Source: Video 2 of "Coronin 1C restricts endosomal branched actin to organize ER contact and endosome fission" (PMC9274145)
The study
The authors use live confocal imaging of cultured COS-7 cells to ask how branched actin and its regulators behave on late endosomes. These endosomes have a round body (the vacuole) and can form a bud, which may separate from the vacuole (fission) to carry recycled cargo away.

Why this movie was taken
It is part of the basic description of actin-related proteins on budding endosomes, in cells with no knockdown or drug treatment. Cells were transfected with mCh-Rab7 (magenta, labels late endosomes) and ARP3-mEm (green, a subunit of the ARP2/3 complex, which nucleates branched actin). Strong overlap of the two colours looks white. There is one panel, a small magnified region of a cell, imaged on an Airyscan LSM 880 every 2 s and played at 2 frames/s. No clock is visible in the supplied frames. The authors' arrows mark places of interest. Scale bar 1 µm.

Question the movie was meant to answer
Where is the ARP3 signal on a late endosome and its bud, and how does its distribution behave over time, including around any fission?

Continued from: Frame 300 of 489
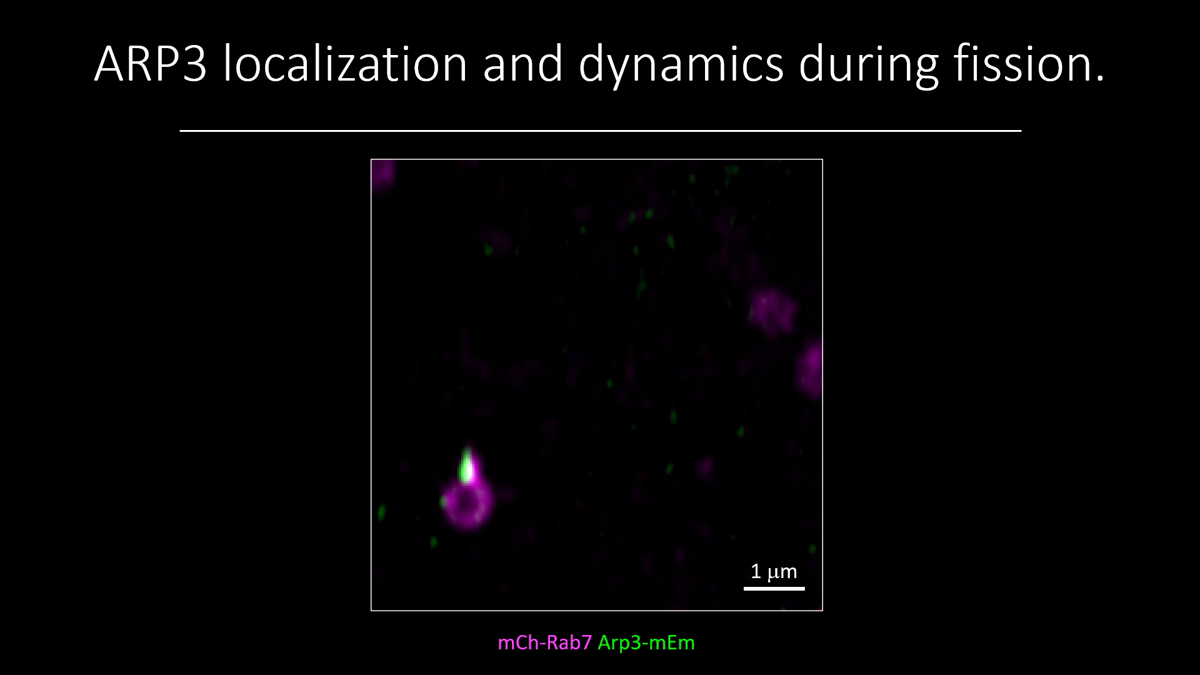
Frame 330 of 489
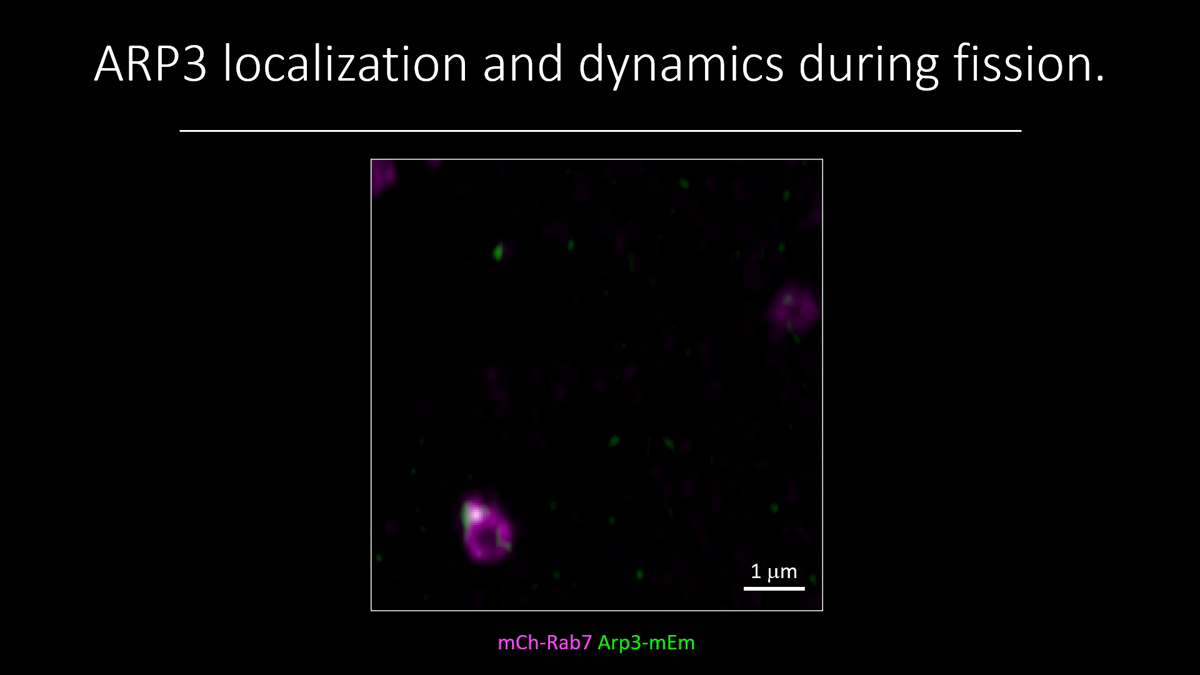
The endosome's stub shortens and broadens over about 4 s, probably folding back into the vacuole instead of growing into a second tubule. It first becomes shorter and blunter, then merges into a wide shoulder on a more oval vacuole. No separated Rab7 carrier is visible, so retraction fits better than fission, though tilt toward the viewing axis could contribute. The vacuole moves about 0.7 µm away from the side bearing the stub and the stub follows, so any hold on its tip, as I suggested last time, was at most brief.

The ARP3 domain travels with this shoulder but turns from a bright streak into a weaker, broader patch, mainly in the last 2 s. Branched actin may be disassembling or spreading as the neck relaxes; defocus could also dim it.

A weak ARP3 patch on the opposite rim persists in both new images, without a bud, while the small lateral spot is gone. A neighbouring vacuole gains an ARP3 wedge that is much weaker 2 s later, so such small domains can be short-lived.

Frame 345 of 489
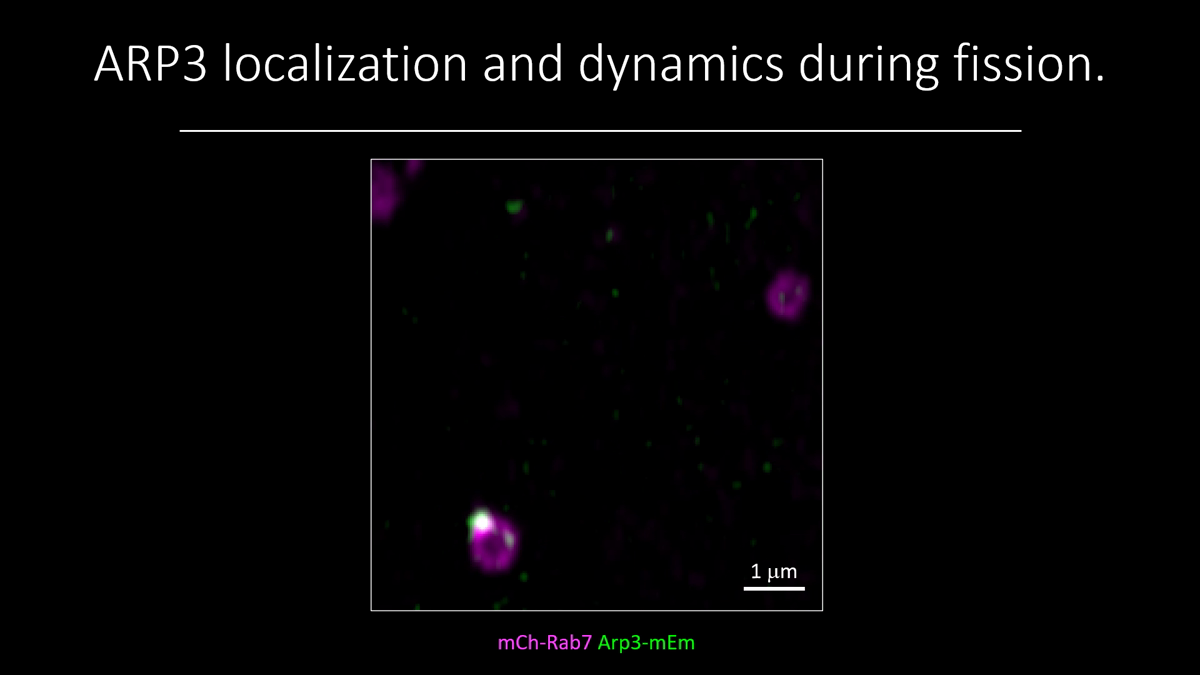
The endosome has rebuilt, or brought back into focus, a compact ARP3 domain at its shoulder within one 2 s image. The weak, broad patch is now a bright spot about 0.35 µm across, so the dimming I described last time was not lasting disassembly of the branched-actin site. WASH could have recruited ARP2/3 again, or the spread domain could have coalesced. Rab7 brightens at the same spot, however, so membrane may also be bunching there as a short bud, or a stub may be seen nearly end-on. A focus change could therefore explain part of the gain.

The vacuole has become rounder and shifted about 0.2 µm, with the main domain keeping its place on it. The ARP3 patch on the opposite rim is now more compact and lies about 0.25 µm closer to the main domain. Whole-vacuole rotation in the plane would have moved both, so this smaller site probably slid or was replaced. No new tubule or fission is seen.

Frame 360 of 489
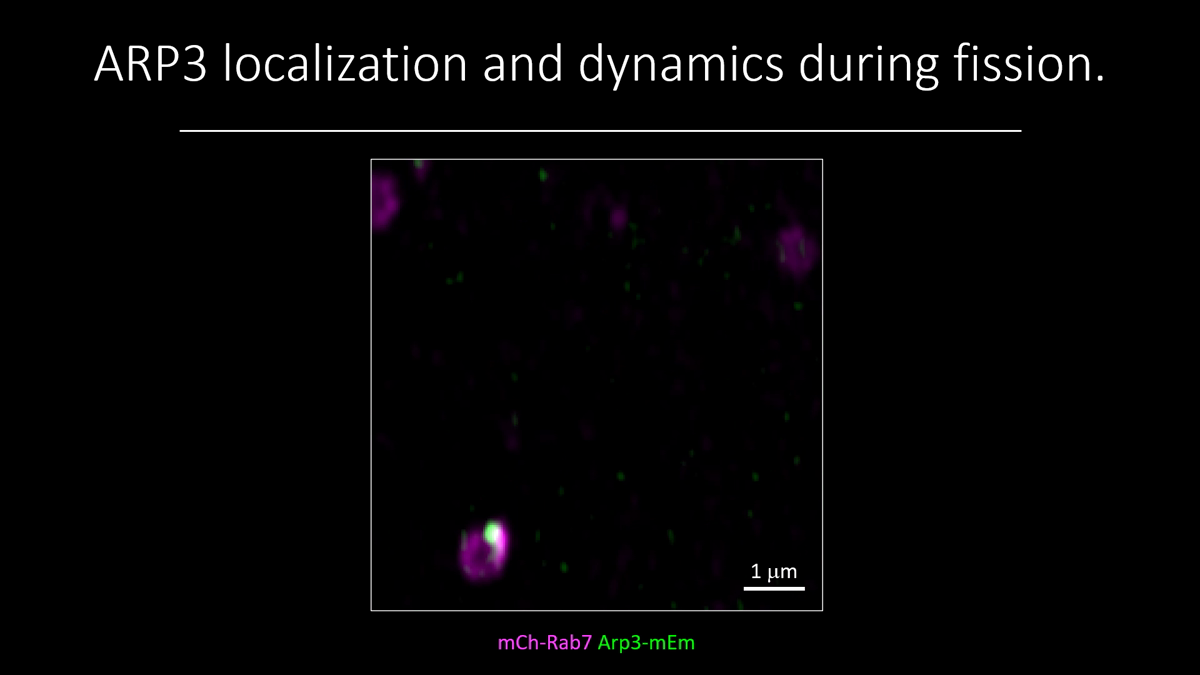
The endosome has shifted its ARP3 domain to the other shoulder of the vacuole in one 2 s image, while keeping it bright and compact. Relative to the vacuole's centre, the domain moved nearly 0.4 µm, so the branched-actin site holds together but is not locked to one position. The vacuole may have rolled, or the domain may have slid within the membrane. Disassembly and reassembly this fast is possible but less likely.

ARP3 now trails from the spot down the rim, where the smaller patch sat, so the two sites have probably merged or been brought into line by rotation. Rab7 brightens along the outer flank of this streak and reaches slightly past it, which could be a short bud folded against the vacuole with ARP3 on its inner side. No free carrier is seen.

The neighbouring vacuole moves about 0.75 µm with only weak ARP3, as in earlier transport steps.

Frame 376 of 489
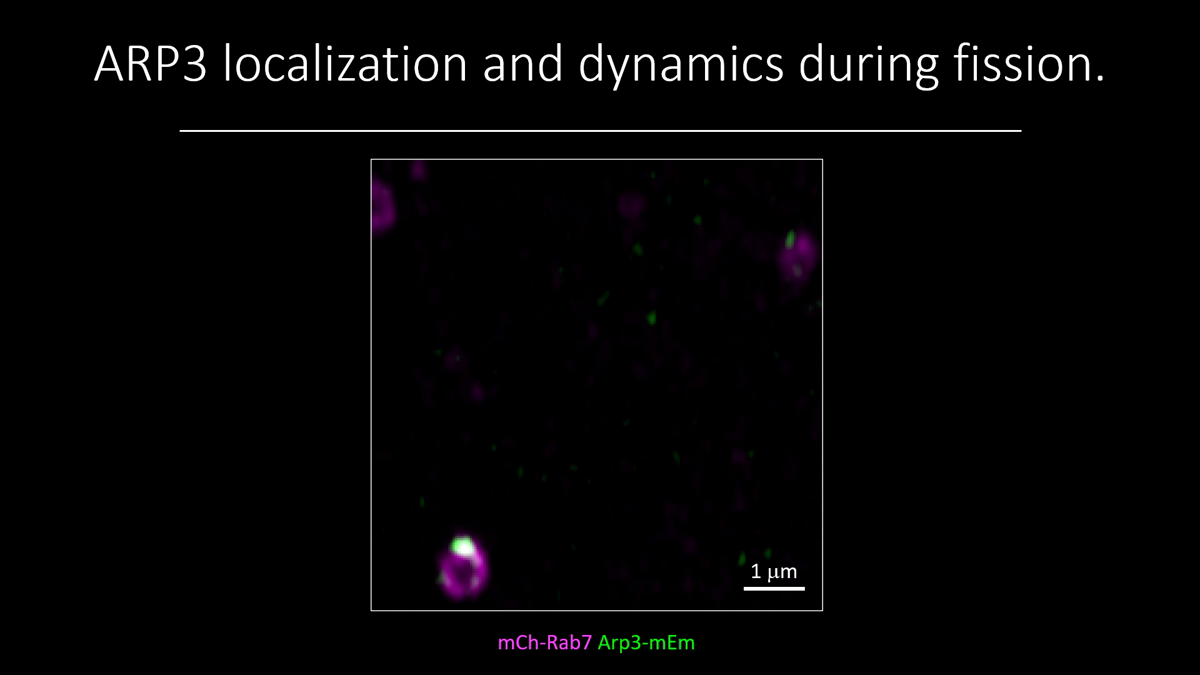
The endosome holds its main ARP3 domain together while the vacuole moves about 0.4 µm within roughly one 2 s image. The domain travels with it and ends at the vacuole's apex, having swung back only about 0.15 µm relative to the vacuole's centre. That favours rolling of the vacuole or sliding of an intact domain over rebuilding the branched-actin network at each position.

ARP3 now forms a broader cap, about 0.4 µm wide, that overlaps Rab7 more fully, and the bright Rab7 flank beside it has shrunk to a weak tail. The short bud I suspected was folded there has probably flattened into the vacuole or turned toward the viewing axis. No tubule or separated carrier is visible, so a strong ARP3 domain is again present without fission.

Weak ARP3 spots lie elsewhere on the rim. The neighbouring vacuole gains a small ARP3 patch without a bud, either through local recruitment or by coming into focus.

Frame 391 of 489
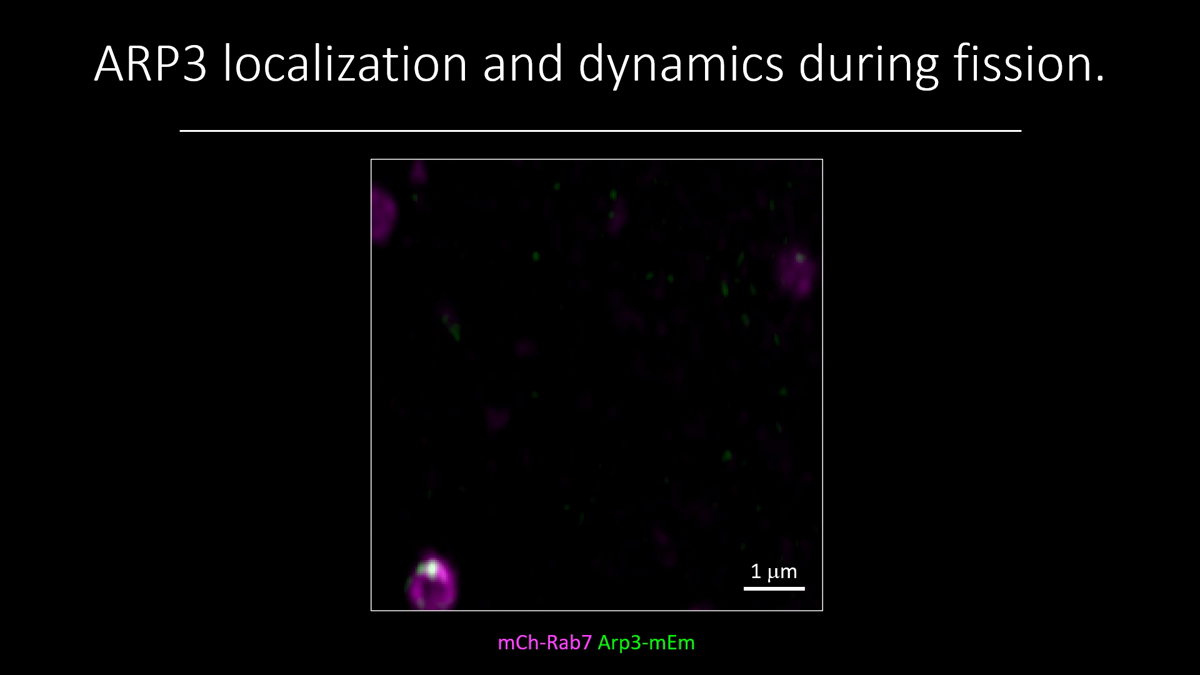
The endosome shrinks its ARP3 domain from a broad cap to a smaller core with a weaker arm along one side of the rim, as the vacuole moves nearly 0.6 µm within one 2 s image. Both parts stay at the same end of the vacuole, so the branched-actin site again travels with its membrane while its extent changes. Some ARP2/3 has probably left the edges of the domain as actin turned over. However, two neighbouring late endosomes now look filled and blurred, so a focus shift may account for part of the loss.

Rab7 now reaches about 0.2 µm beyond the ARP3 core as a faint, blunt tip, where ARP3 previously capped the apex. This could be a short bud with ARP3 at its base, as before the earlier fission, or the vacuole may simply have tilted. No tubule or free carrier is seen.

The neighbouring vacuole's ARP3 patch is reduced to a small, weak spot without any visible bud, so it was either short-lived or is leaving focus.

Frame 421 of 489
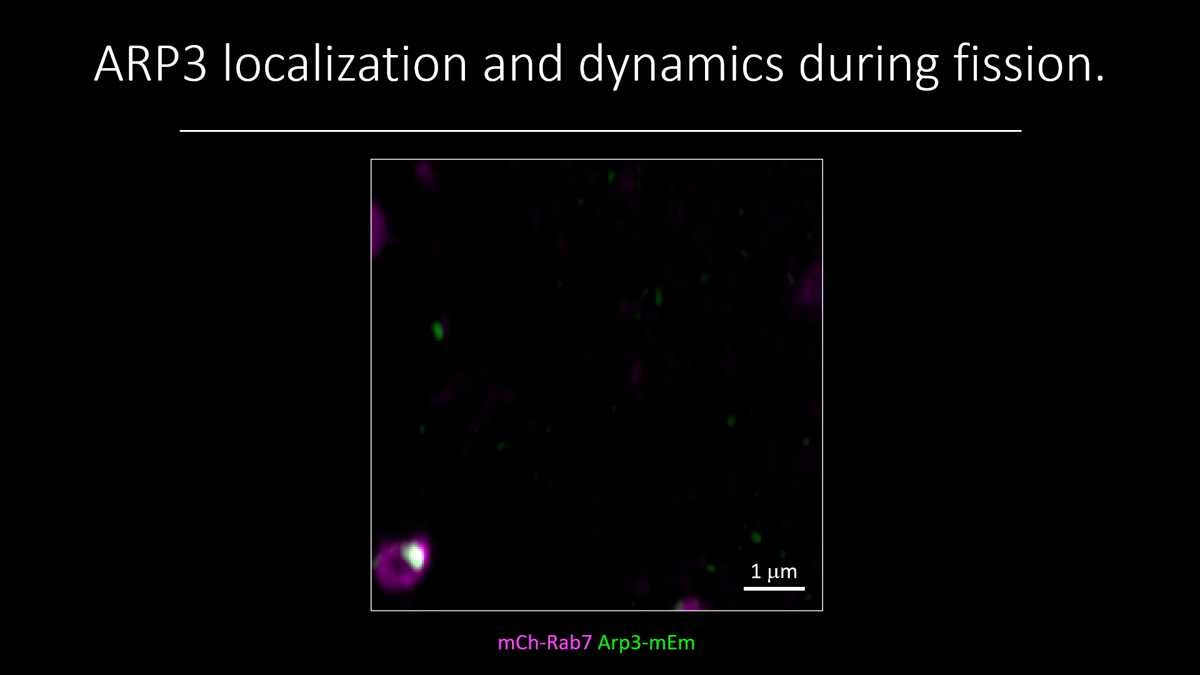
The endosome rebuilds its main ARP3 domain over two 2 s images, so the shrinkage in my last note was not lasting disassembly. The small core first spreads into a cap across one shoulder, then gathers into a bright patch about 0.4 µm long on the other shoulder. Renewed ARP2/3 recruitment, probably through WASH, or coalescence of the cap would fit. The vacuole's own focus may contribute, although the neighbouring late endosomes stay blurred.

Most of the movement comes in the second step, when the vacuole travels about 0.5 µm and the domain shifts about 0.3 µm relative to its centre, again consistent with rolling or sliding of an intact domain.

Rab7 extends just beyond the patch and the vacuole is drawn out toward it, which strengthens the case for a short bud with ARP3 at its base. No long tubule or free carrier is seen.

A separate ARP3 patch brightens beside only weak Rab7, so it may belong to another compartment or to a late endosome mostly out of focus.

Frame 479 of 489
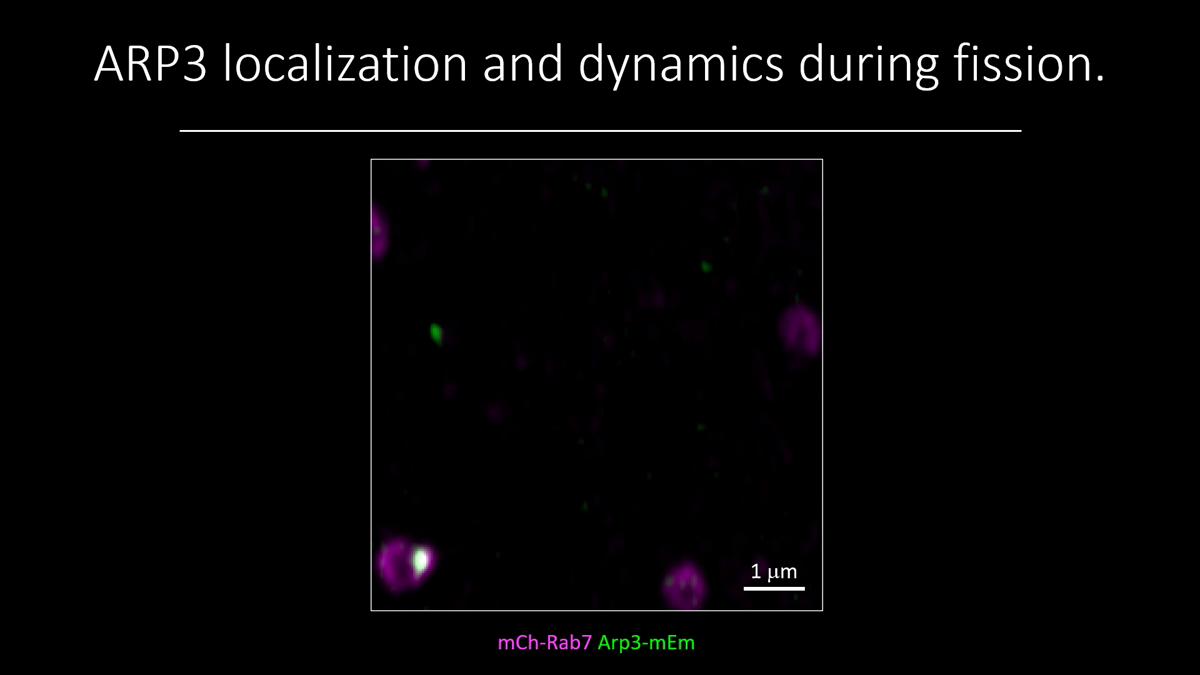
The endosome holds its rebuilt ARP3 domain through two further 2 s images, so this is a sustained branched-actin site. The vacuole is almost stationary, yet the domain shifts about 0.15 µm around the shoulder and becomes a slightly narrower, upright patch. Slow rolling or sliding of an intact domain fits best. Rab7 still forms a small cap beyond the patch, leaving ARP3 between the vacuole body and this tip, as expected for the base of a short bud. The cap has not lengthened and no carrier is visible, so the ARP3 has produced no second fission.

Two neighbouring late endosomes each move roughly 0.5 µm within the second step, with only faint ARP3 spots, again consistent with motor transport.

The separate ARP3 patch brightens briefly, stays almost in place and now has no clear Rab7 beside it. That favours another compartment, perhaps an early endosome or an endocytic site, over a late endosome.

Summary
Late endosomes send membrane proteins for recycling into a bud, while the vacuole keeps material bound for degradation. From other work, WASH activates ARP2/3 on this membrane to build branched actin. The movie contains 20 different images, some held on screen longer than others. At 2 s per image, and if none were left out, it covers about 38 s of cell time.

At the start, ARP3 lay along one flank of a short bud. At about 4 s (frame 50) the bud had been drawn into a thin tubule. By 6-8 s (frames 65-80) ARP3 was a compact spot at its base. Fission very probably followed in the next image step, between about 8 and 10 s (frames 80 and 164). The carrier left at close to 1 µm/s without detectable ARP3, while the vacuole kept its ARP3 domain and a short stub. For the remaining 28 s or so, this domain moved with the vacuole, weakened and recovered, and shifted around the rim. Short bud-like projections came and went, but no second fission was seen.

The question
The movie answers this partly. Location is clear for this endosome: ARP3 forms a discrete domain on the bud or at its junction with the vacuole (frames 1, 65, 80), not an even coat. It is dynamic, leaving most of the bud by frame 35, appearing briefly at the tip (frame 50) and concentrating at the base before fission. Afterwards it stays on the vacuole side (frames 164-285) and persists to frame 479. In the companion movies actin and coronin 1C also stay on the vacuole side, whereas FAM21, a WASH subunit, leaves along the departing bud. The cut itself fell between two images, the carrier's later identity is uncertain, and there is only one probable fission. The movie therefore does not show whether ARP3 constricts, cuts or stabilises the neck. It also cannot show the ER, which in other work contacts the bud just before fission and sets its place and timing (PMC9481738).

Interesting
1. The ARP3 domain outlives fission by about 28 s without producing another carrier (frames 164-479). It may be a reusable budding site that needs a further trigger. In the FAM21 companion movie, WASH leaves with the carrier, although some FAM21 remains on another projection of that vacuole. ARP3 could therefore be kept by leftover WASH or by the actin network itself. Persistence is well supported; reuse and the cause are guesses. Imaging ARP3, WASH, ER and cargo together on many endosomes for longer would show what holds the site and whether successive buds arise there.

2. The domain shifts around the vacuole as a compact unit (frames 345-376, 421-479). The vacuole may roll, or the domain may slide within the membrane. I am moderately sure it moves intact, but not how. Fast volumetric imaging with a second fixed mark on the membrane would separate these, and photobleaching ARP3 would measure its turnover.

3. The bud's bulbous tip became an even tubule within one 2 s image step (frames 65-80), just before the probable fission. Tension from motors may draw membrane back along the stalk, although tilt could contribute. My confidence is low to moderate. Acutely blocking dynein or kinesin, or depolymerising microtubules, while imaging in three dimensions would test this.

